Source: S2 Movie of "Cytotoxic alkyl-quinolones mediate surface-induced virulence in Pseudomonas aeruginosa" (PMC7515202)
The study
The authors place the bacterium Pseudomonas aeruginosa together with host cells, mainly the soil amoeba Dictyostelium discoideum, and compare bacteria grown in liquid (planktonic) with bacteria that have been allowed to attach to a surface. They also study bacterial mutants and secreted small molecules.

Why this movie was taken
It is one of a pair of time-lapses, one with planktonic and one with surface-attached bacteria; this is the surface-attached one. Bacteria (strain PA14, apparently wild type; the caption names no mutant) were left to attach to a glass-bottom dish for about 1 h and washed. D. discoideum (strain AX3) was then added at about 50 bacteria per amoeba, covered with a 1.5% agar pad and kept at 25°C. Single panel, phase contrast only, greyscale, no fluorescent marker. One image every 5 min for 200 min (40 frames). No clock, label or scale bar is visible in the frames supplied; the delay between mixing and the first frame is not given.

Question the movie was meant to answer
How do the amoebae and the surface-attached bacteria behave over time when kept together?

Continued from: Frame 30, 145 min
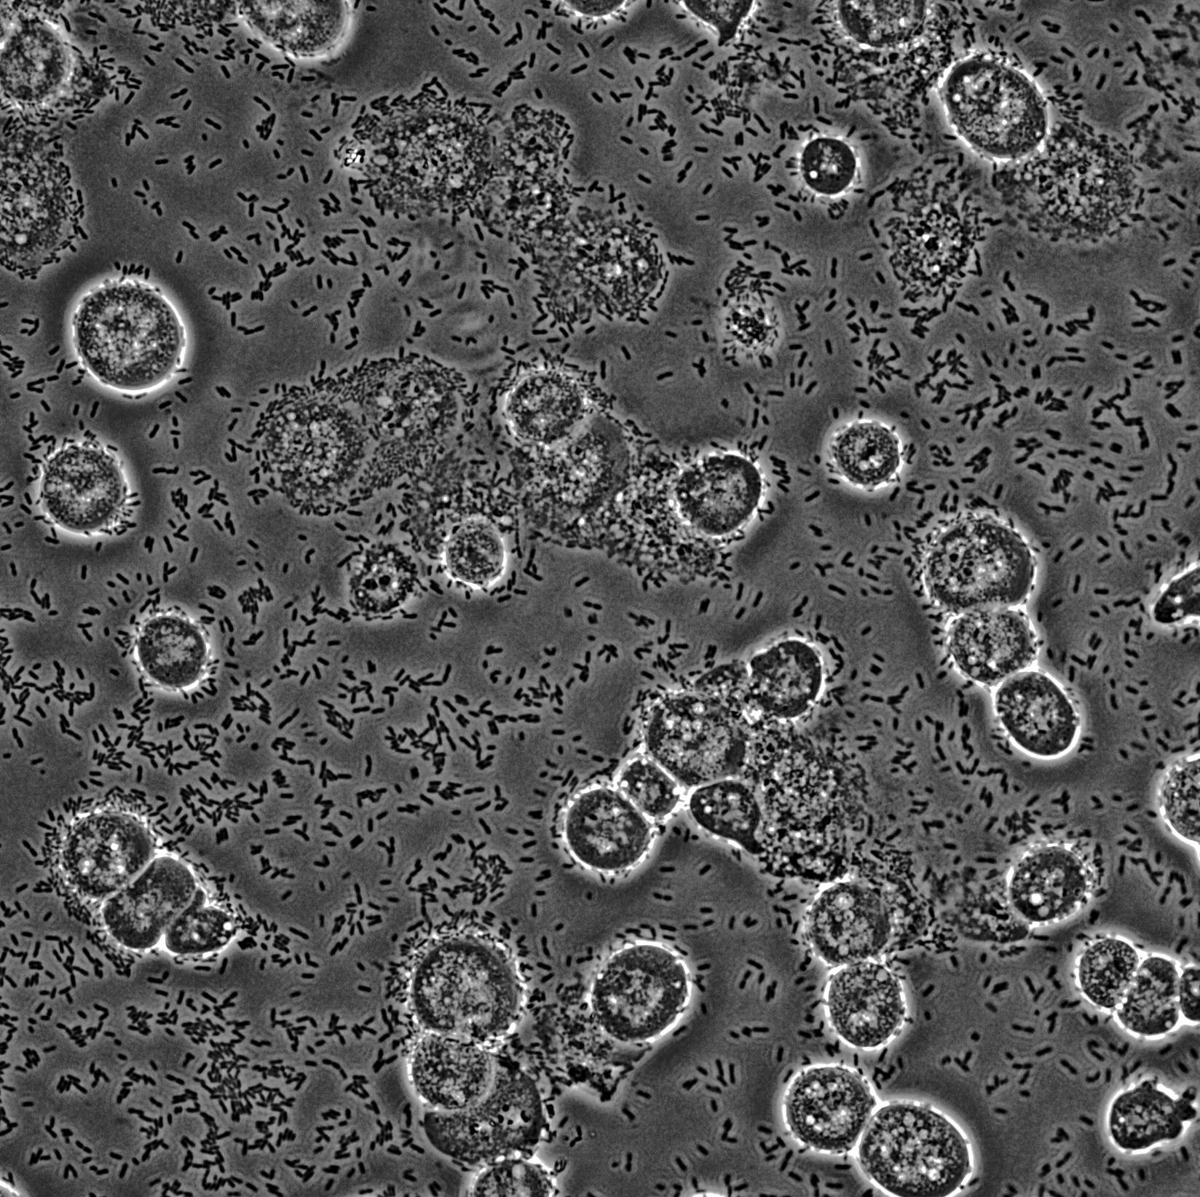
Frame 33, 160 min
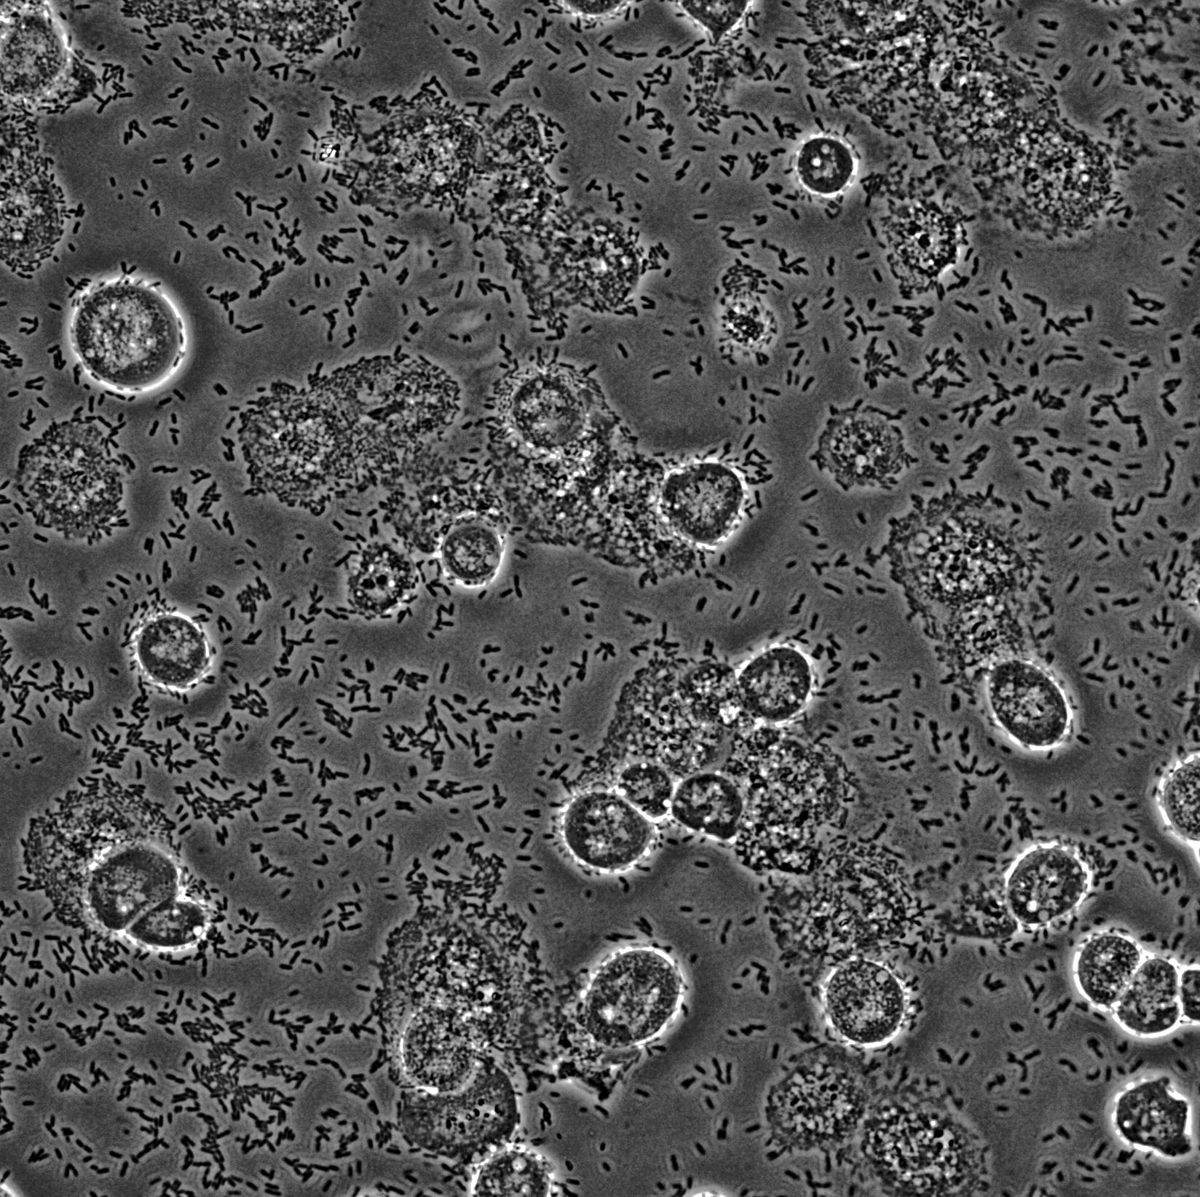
The killing wave continues at much the same pace: about a dozen more amoebae lose their bright border and become granular ghosts, roughly half by 150 min and the rest by 160 min. Several ghosts spread wider than the cells they came from, as expected when a ruptured membrane no longer holds cortical tension and the cell flattens under agar. Rods cover more of each ghost as soon as the cell ruptures, so many were probably already on the amoeba or inside it.

Touching cells now often fall in sequence. In the chain of three right of centre the top cell ruptures by 150 min and the middle one by 160 min; in the lower pair one goes by 155 min and its partner by 160 min. The last bounded cell of the upper-right chain also goes by 155 min, after its partner. Lysis might hasten a neighbour's death, but isolated cells at left and upper centre-right also rupture, and other survivors stay intact against ghosts, so toxin exposure with variable resistance still fits better.

The lower-right cell keeps reshaping its corners. The tapered cell in the central cluster rounds up as its large neighbour ruptures, through released pressure or loss of its own protrusion. Free rods remain abundant, without visible clearing.

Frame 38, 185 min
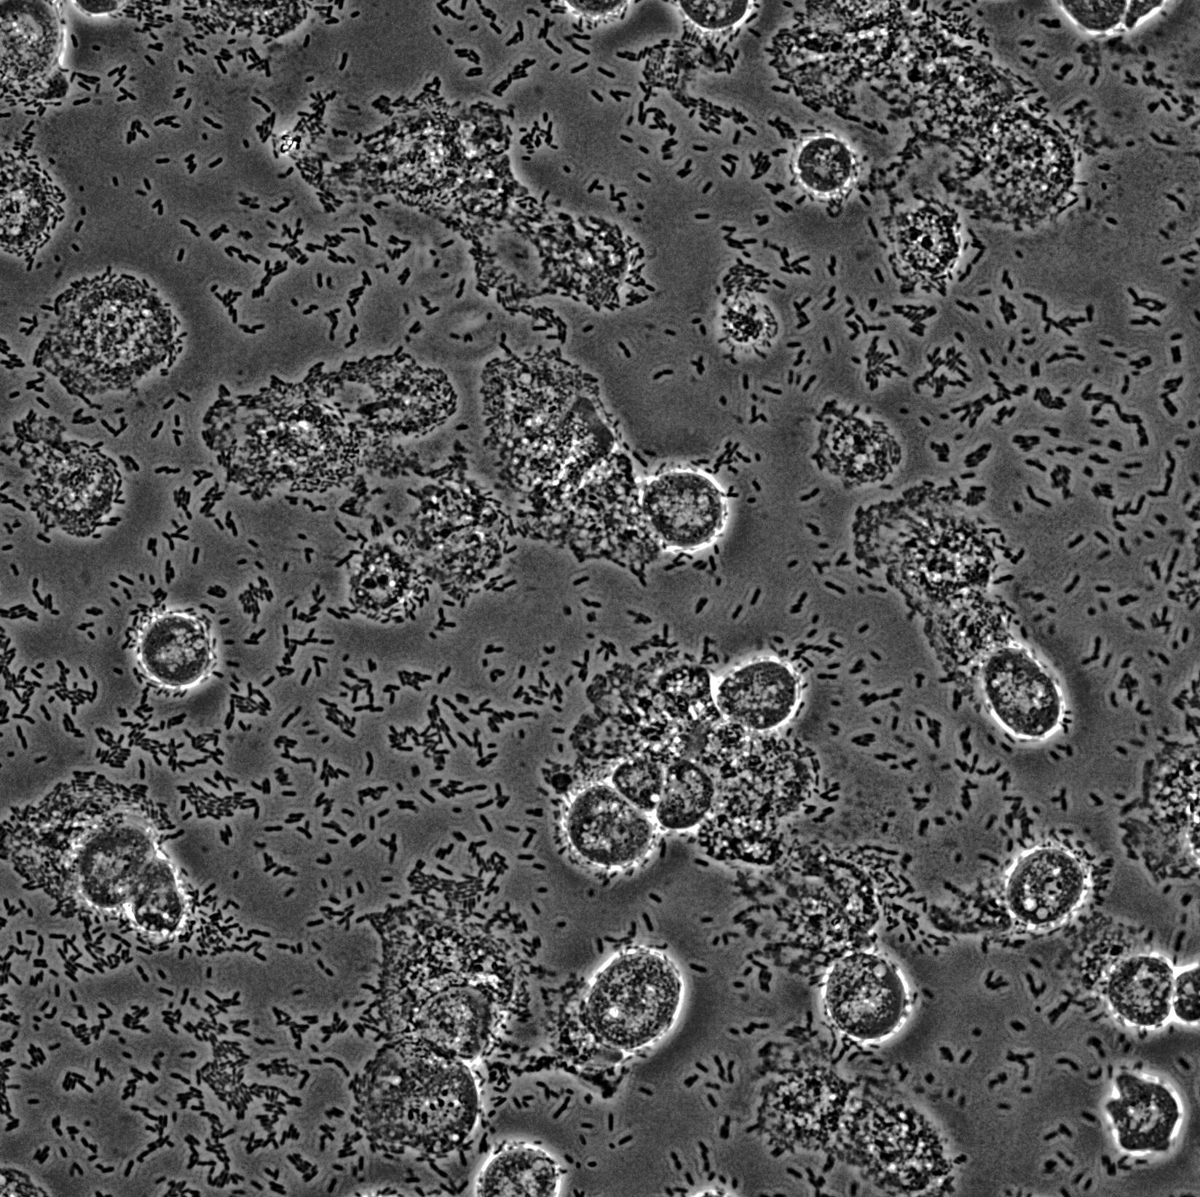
The killing wave is slowing, with about six more amoebae losing their border in 25 min against a dozen in the previous 15. The large cell at upper left and one at the right edge rupture by 165 min, the small cell beside the central chain by 170 min, and one of the lower-right trio by 185 min; the chain's upper cell and the dark lower cell fade between. Fewer cells are left to kill, and those remaining may be more resistant, so weaker bacterial attack need not be the cause. Survivors are mostly immobile discs; the lower-right cell still throws out and withdraws prongs.

Ghosts now change too. Several become ragged, notched or drawn out. The rods crowded over them are not a late arrival: coverage jumped when each cell ruptured and has changed little since, so most were probably on or in the amoeba already, or reached it within minutes. Cytoskeletal remains may contract or be degraded by released or bacterial enzymes; rods pulling with type IV pili could add force, but this is a guess. No resealing is visible. Free rods remain abundant, without clear grazing.

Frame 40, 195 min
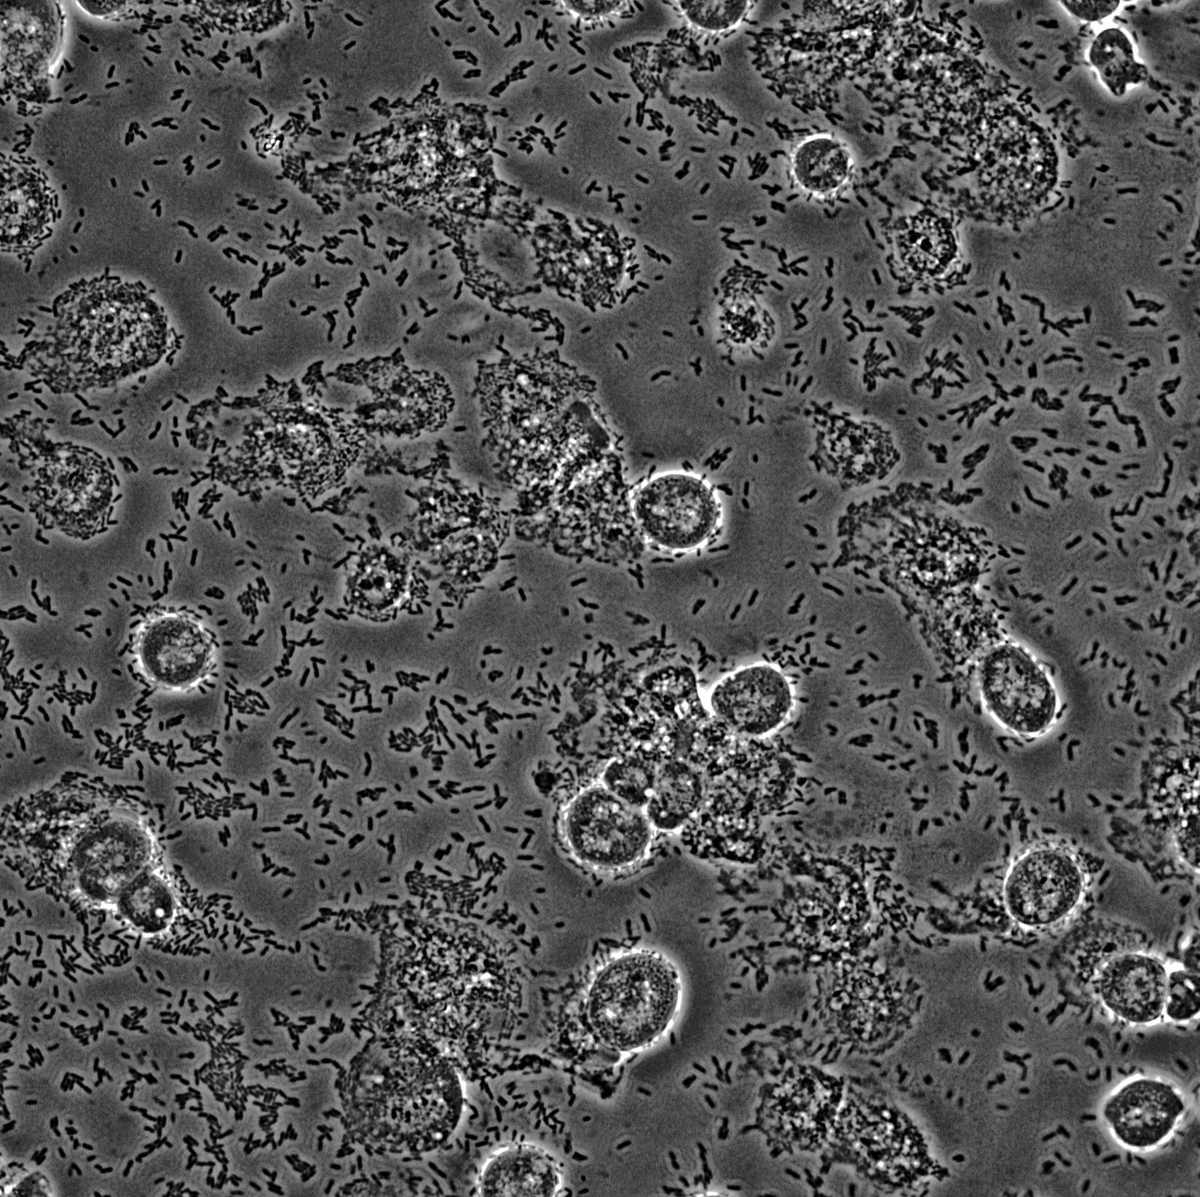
Killing has slowed but not stopped. The round cell below the lower-right ghosts keeps its border and vacuoles at 190 min and is a wider granular ghost by 195 min, so membrane failure is still abrupt. The faint body inside the large lower-central ghost also loses its outline, probably the last of an already failing cell.

A few amoebae still have a working cortex. The lower-right cell withdraws its prongs over both steps and is almost round; earlier reversals mean this could be a pause rather than injury. A small dark cell at the upper-right edge pushes into the field and becomes lobed, while the small cell on the lower-left ghost changes from lobed to round. Most other survivors remain still discs.

Older ghosts continue to break down: the left-central one loses its even margin, and the far-left one trails debris. Loss of cytoskeletal support and enzymatic digestion would fit, perhaps with bacterial pulling. Rods remain abundant, so the surface-attached bacteria have clearly prevailed here, though the movie cannot identify the toxin.

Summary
*Dictyostelium* feeds by actin-driven crawling and phagocytosis, while *P. aeruginosa* can injure predators with secreted or injected factors. From the start most amoebae rebuilt their cortex within minutes, with rods at their margins but no uptake I could identify. This activity declined steadily: the outline change per 5 min fell from about 29% of the amoeba footprint to 21% by 45 min and 10% by 110 min, as cells withdrew protrusions and rounded up. Coarse speckling, probably damaged or swollen organelles, appeared around 60 to 65 min and spread by 90 min. The first clear loss of a previously well-bounded amoeba came between 105 and 110 min. A wave of death followed: eleven cells by 130 min and about twenty-two more by 160 min, most going from bounded to granular ghost within 5 min, as membrane rupture would. Losses then slowed. By 195 min about 40 of some 60 followed amoebae had lysed, and most survivors were still, rounded discs. No cell division was seen; pairs that seemed to split were neighbours parting. The textureless cell at the start was not typical of this death: its rod-sized inclusions sat in swelling compartments, and its fate stayed ambiguous.

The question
Kept together with surface-attached PA14, the amoebae were active at first, slowed, rounded up, became speckled and then mostly lysed between 110 and 185 min, while rods remained abundant without clear grazing. Compare 0 and 25 min (active), 65 min (mostly rounded), 130 min (rounded cells among ghosts) and 195 min (mostly ghosts). In the paired planktonic movie, also under an agar pad, amoebae were still lobed at 45, 95 and 195 min, no ghosts were seen at those times, and free rods fell more than tenfold. Agar and imaging alone are therefore unlikely to explain the killing, and attachment is associated with a reversed outcome. These are single fields, with different amoeba densities, and no toxin is identified. Uptake could have been missed at 5-min intervals, and true start times are unknown.

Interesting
1. Injury preceded rupture by tens of minutes: the uppermost trio cell was speckled by 65 min but bounded until 105 min. Slow organelle damage may lead to sudden membrane failure, although rods on the cell's upper surface could add to the speckling. I am confident of the order, not the mechanism. Propidium iodide, with lysosomal and mitochondrial reporters, would test it; washing away bacteria after rounding would show whether injury is reversible.

2. Susceptibility varied between touching cells. Some darker, less speckled amoebae kept remodelling past 160 min. They could differ in cell-cycle stage, macropinocytosis or local dose. The variation is clear; its cause is a guess. Cell-cycle reporters, uptake tracers and single-cell tracking could separate these.

3. Rods covered each ghost from the first frame after rupture, with little later increase. That points to bacteria already on the amoeba or inside it, exposed as the cell flattens, more than to slow recruitment, though arrival within 5 min is not excluded. The timing is clear in isolated cells; the origin is a guess. Fluorescent bacteria imaged in three dimensions every few seconds, with pilus and chemotaxis mutants, would distinguish these.

